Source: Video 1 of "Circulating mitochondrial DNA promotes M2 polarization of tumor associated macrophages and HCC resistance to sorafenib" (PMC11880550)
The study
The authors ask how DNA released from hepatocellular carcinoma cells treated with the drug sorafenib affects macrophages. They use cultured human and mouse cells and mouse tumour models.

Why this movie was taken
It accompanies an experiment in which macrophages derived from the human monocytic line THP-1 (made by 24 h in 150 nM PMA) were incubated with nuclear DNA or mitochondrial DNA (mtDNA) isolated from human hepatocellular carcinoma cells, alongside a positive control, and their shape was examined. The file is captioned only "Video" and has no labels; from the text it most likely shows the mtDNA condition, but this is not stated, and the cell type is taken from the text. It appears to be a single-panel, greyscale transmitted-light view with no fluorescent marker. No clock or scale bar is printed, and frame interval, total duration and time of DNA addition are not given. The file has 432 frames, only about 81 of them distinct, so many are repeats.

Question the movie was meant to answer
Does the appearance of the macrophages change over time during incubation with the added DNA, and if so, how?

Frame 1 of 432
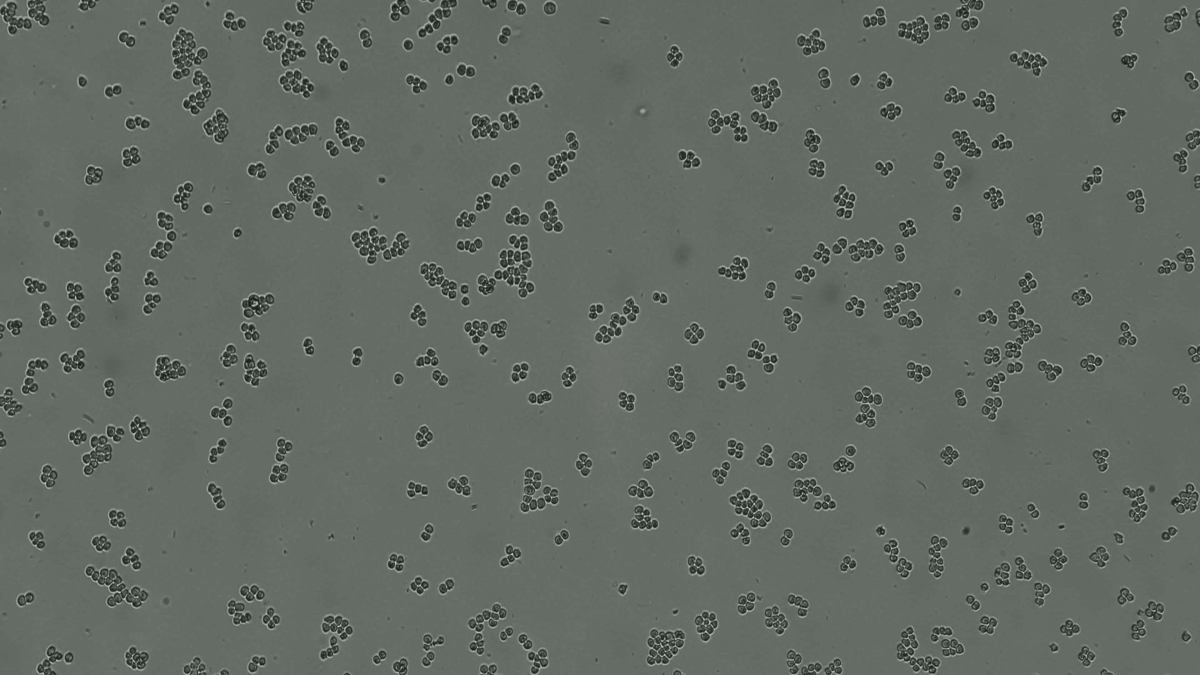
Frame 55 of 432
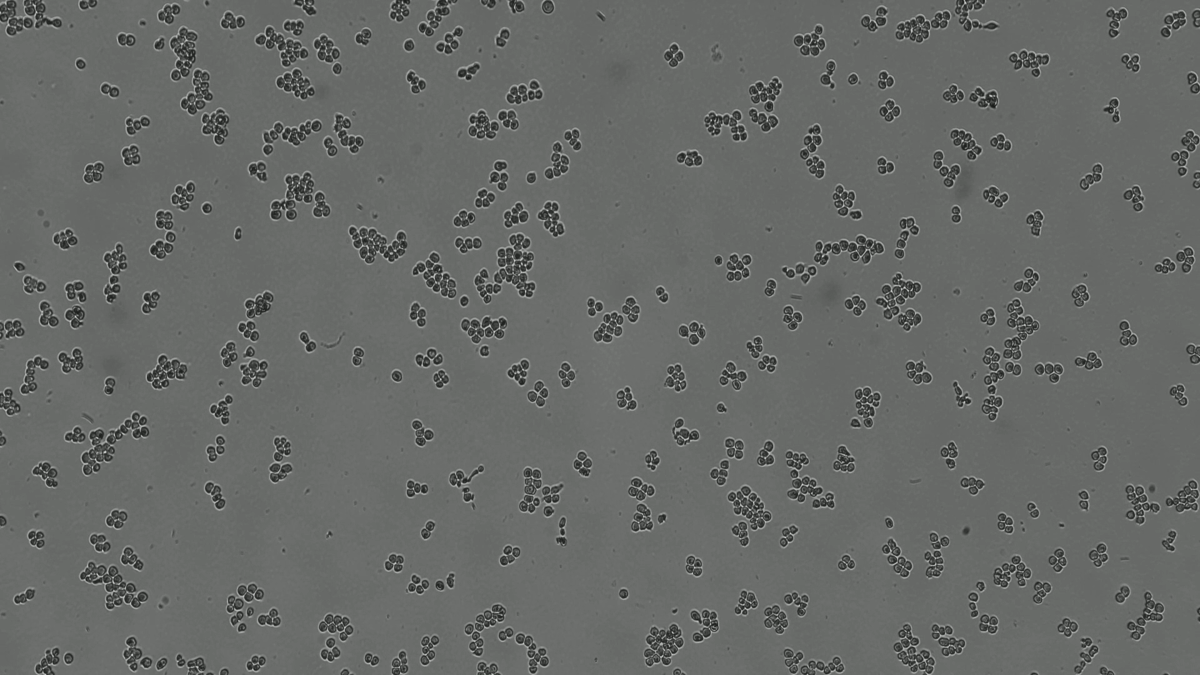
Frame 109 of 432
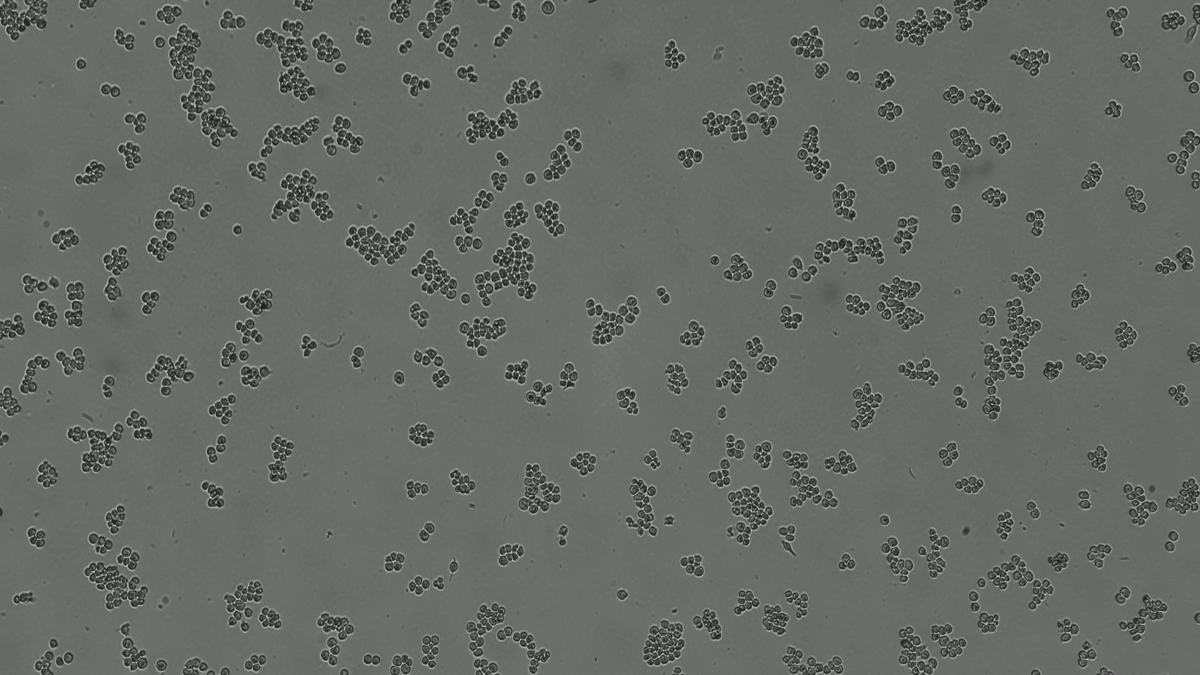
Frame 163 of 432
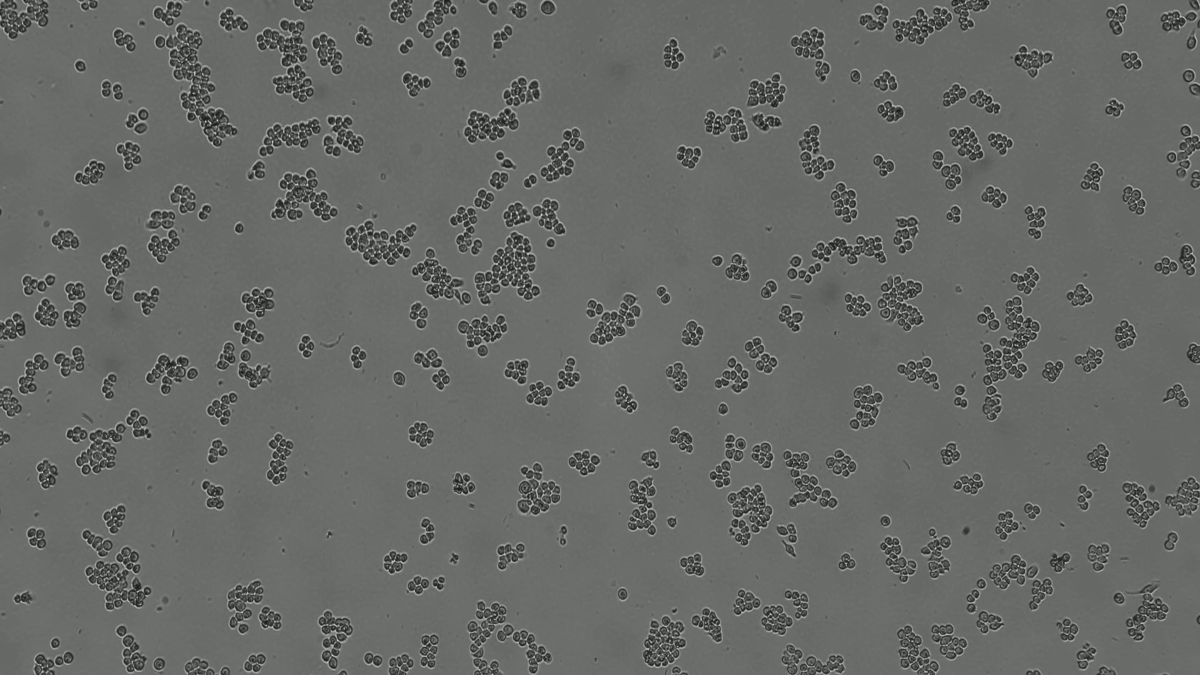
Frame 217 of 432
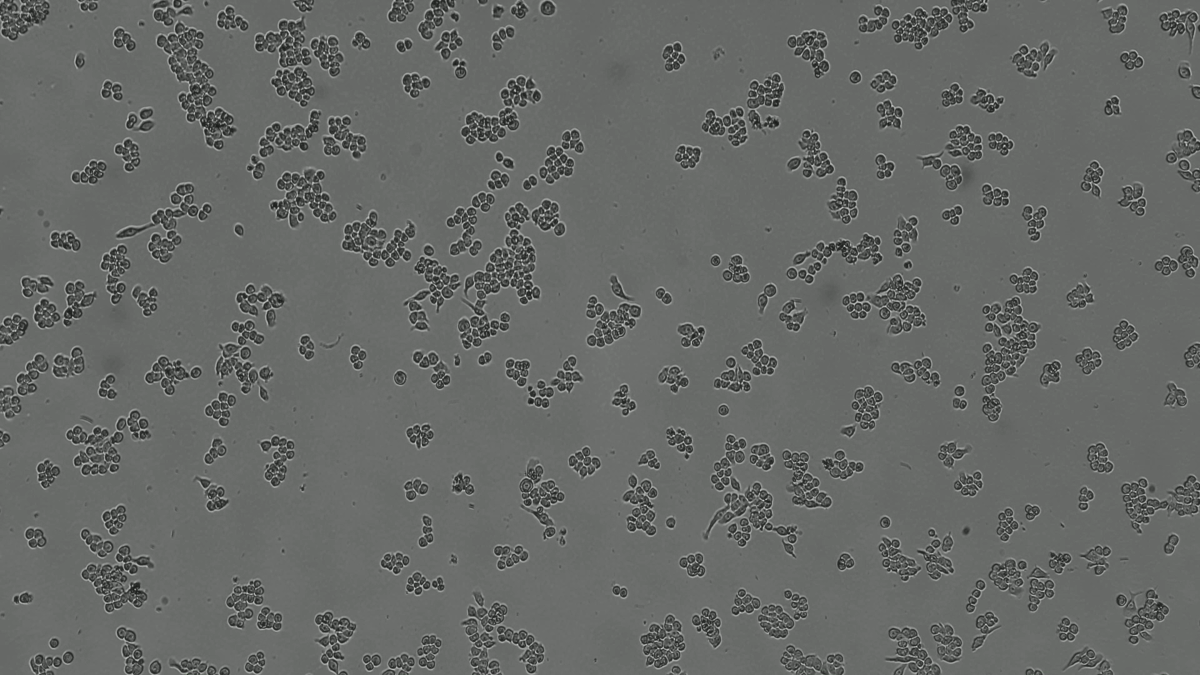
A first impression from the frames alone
Sustained growth as compact colonies does not look like PMA-differentiated THP-1 cells. Seen: groups of two to four round cells enlarge in place into cobblestone colonies, divisions are directly visible, and the notes estimate about a 2.5-fold rise in cell number. Established: PMA usually slows THP-1 cycling and makes the cells adherent. Inference: differentiation is incomplete or reversing after PMA removal, or the movie shows another line. Round adherent clones that later become spindle-shaped would also fit a mouse line such as RAW 264.7, and the study uses mouse cells. This affects which DNA-sensing biology applies.

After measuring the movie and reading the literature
"Macrophages" in movie are a dividing population
Cells described as human macrophages made by a treatment that normally stops division keep dividing in place (47 of 63 isolated clumps clearly gained cells in the first third of the movie), but whether they are the study's mouse line or poorly differentiated human cells cannot be told from the movie.

What cannot be tested comes first: no control movie, no frame interval, no species test, and the partner image, Fig. S7A, could not be opened. Identity and cause are therefore inference.

PMA-treated THP-1 cells serve as macrophages because PMA makes them adhere and largely stop dividing; in a responsive clone fewer than 10% have intermediate DNA content by 24 h (PMC7347797). The paper cites this movie as THP-1-derived macrophages turning spindle-shaped with mtDNA.

What is seen. The field starts as anchored clumps of round cells. Of all 63 isolated clumps passing one filter, 49 held two or four cells, suggesting recent rounds of division. By frame 147, 47 of 63 had clearly gained cells, 13 had not or were unclear and 3 were dying; 26 of 35 quartets reached seven or eight (unblinded eye count). Three neighbouring quartets were followed through rounding and splitting to about eight cells. One divided again, to about fourteen, roughly 30 images later; another lost cells to death; in the third a round member stretched into a spindle, so at least that spindle cell arose inside a dividing clone. Across the field automatic counts rise 2.4-fold (1.5 to 2.95 depending on detector) and covered area from 17% to 56%; all twelve regions gain cells. Drift and repeated frames do not explain this. An apparent late acceleration was mainly undercounting of tight clones and is withdrawn.

What it may mean. This field is not a uniformly arrested population. The closest match is the paper's own RAW264.7: packed islands in Fig. 4D, with spindle cells between them in the mtDNA panel, while THP-1 panels show scattered cells (by eye). I put this at about 55%. The main rival, about 33%, is poorly differentiated THP-1: only around half of parental cells adhere in PMA (PMC8203323), resistant cells may expand, and not every clump here grows. Against RAW264.7 stand the text's label, stated STR authentication, and elongated cells in THP-1 mtDNA panels.

Standing. The observation is confirmed. The interpretation is partly supported: "does not behave like arrested PMA-THP-1" holds for this one field; which cell it is stays open. The passages read describe shape only, not division. Every likely cause is ordinary; what remains new is a caution about this movie, where shape change and crowding by growth occur together without a control. Raw metadata, species PCR, and EdU in PMA wells with and without DNA would settle it.

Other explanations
1) THP-1 with incomplete or reversed differentiation, about 33%. For: the text's label; 24 h PMA with no rest period in the passages read; only around 50% of parental THP-1 adhere with PMA (PMC8203323); a resistant subset may expand at 48-96 h (PMC7347797); human RNA-seq lists cell cycle and DNA replication, direction unknown; 16/63 clumps not clearly growing. Against: growth in 47/63 clumps is more than a small subset; undifferentiated THP-1 normally float (established knowledge) while these stay anchored.
2) Another adherent line, for example a tumour line, about 8%. For: colonies and spindles are not macrophage-specific. Against: small round cells without epithelial flattening at first.
3) Fully arrested PMA-THP-1, the rise in number coming from settling, migration or aggregation, about 3%. Against: divisions seen directly, twice in one clone; growth in all 12 regions.
4) Spindle cells are a second contaminating line rather than the same cells: not general, since in one followed clone a round member turned spindle; only one such case was followed.
5) Counting, focus or repeated-frame artefact, under 1%.

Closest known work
Nearest: PMC7347797 (opened): PMA arrests THP-1, under 10% of cells with intermediate DNA content by 24 h; adherent, variable shapes; possible late expansion of a resistant subset. Same: claimed cell and inducer. Different: here 47/63 clumps divide. Left as new: only that this particular published movie shows a cycling population, which is a caution about one dataset, not new biology.
PMC8203323 (opened): parental THP-1 only around 50% adherent in PMA; wild-type responsive clone growth-arrests.
PMC2800192 (opened): PMA without rest gives weaker adherence; no division movie.
PMC8276023 (opened): PMA-THP-1 versus untreated RAW264.7 as M0; M2 cells more elongated.
PMC4456401 (opened): CpG-B DNA induces IL-1Ra through TLR9/MyD88 and raises RAW264.7 proliferation and migration; synthetic DNA, with controls the movie lacks.
PMC5995401, PMC8877082 (opened): RAW264.7 passage studies; the passages returned had no colony-shape description, so RAW264.7 colony shape rests on Fig. 4D and general knowledge.
PMC13391863 (opening only): line misidentification remains common.

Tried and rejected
1) Growth acceleration: a fit to automatic counts broke near frame 273 (doubling about 94 images before, 38 after). Hand counts give 1.57-fold by frame 147, about 37 images per doubling, and a tracked clone has about 30 images between waves; the slow early phase is mainly undercounting. Rejected.
2) "Almost every clone divides" and "odd sizes nearly absent": counted in all 63 clumps and narrowed to 47/63 growing and 49/63 of size 2 or 4.
3) Line identity from doubling time in hours: impossible without a frame interval.
4) First texture mask included the halo; its area discarded for a check.
5) Fig. S7A image unavailable; Fig. S7B blot opened and uninformative.
6) Division of spindle cells themselves: not measured.

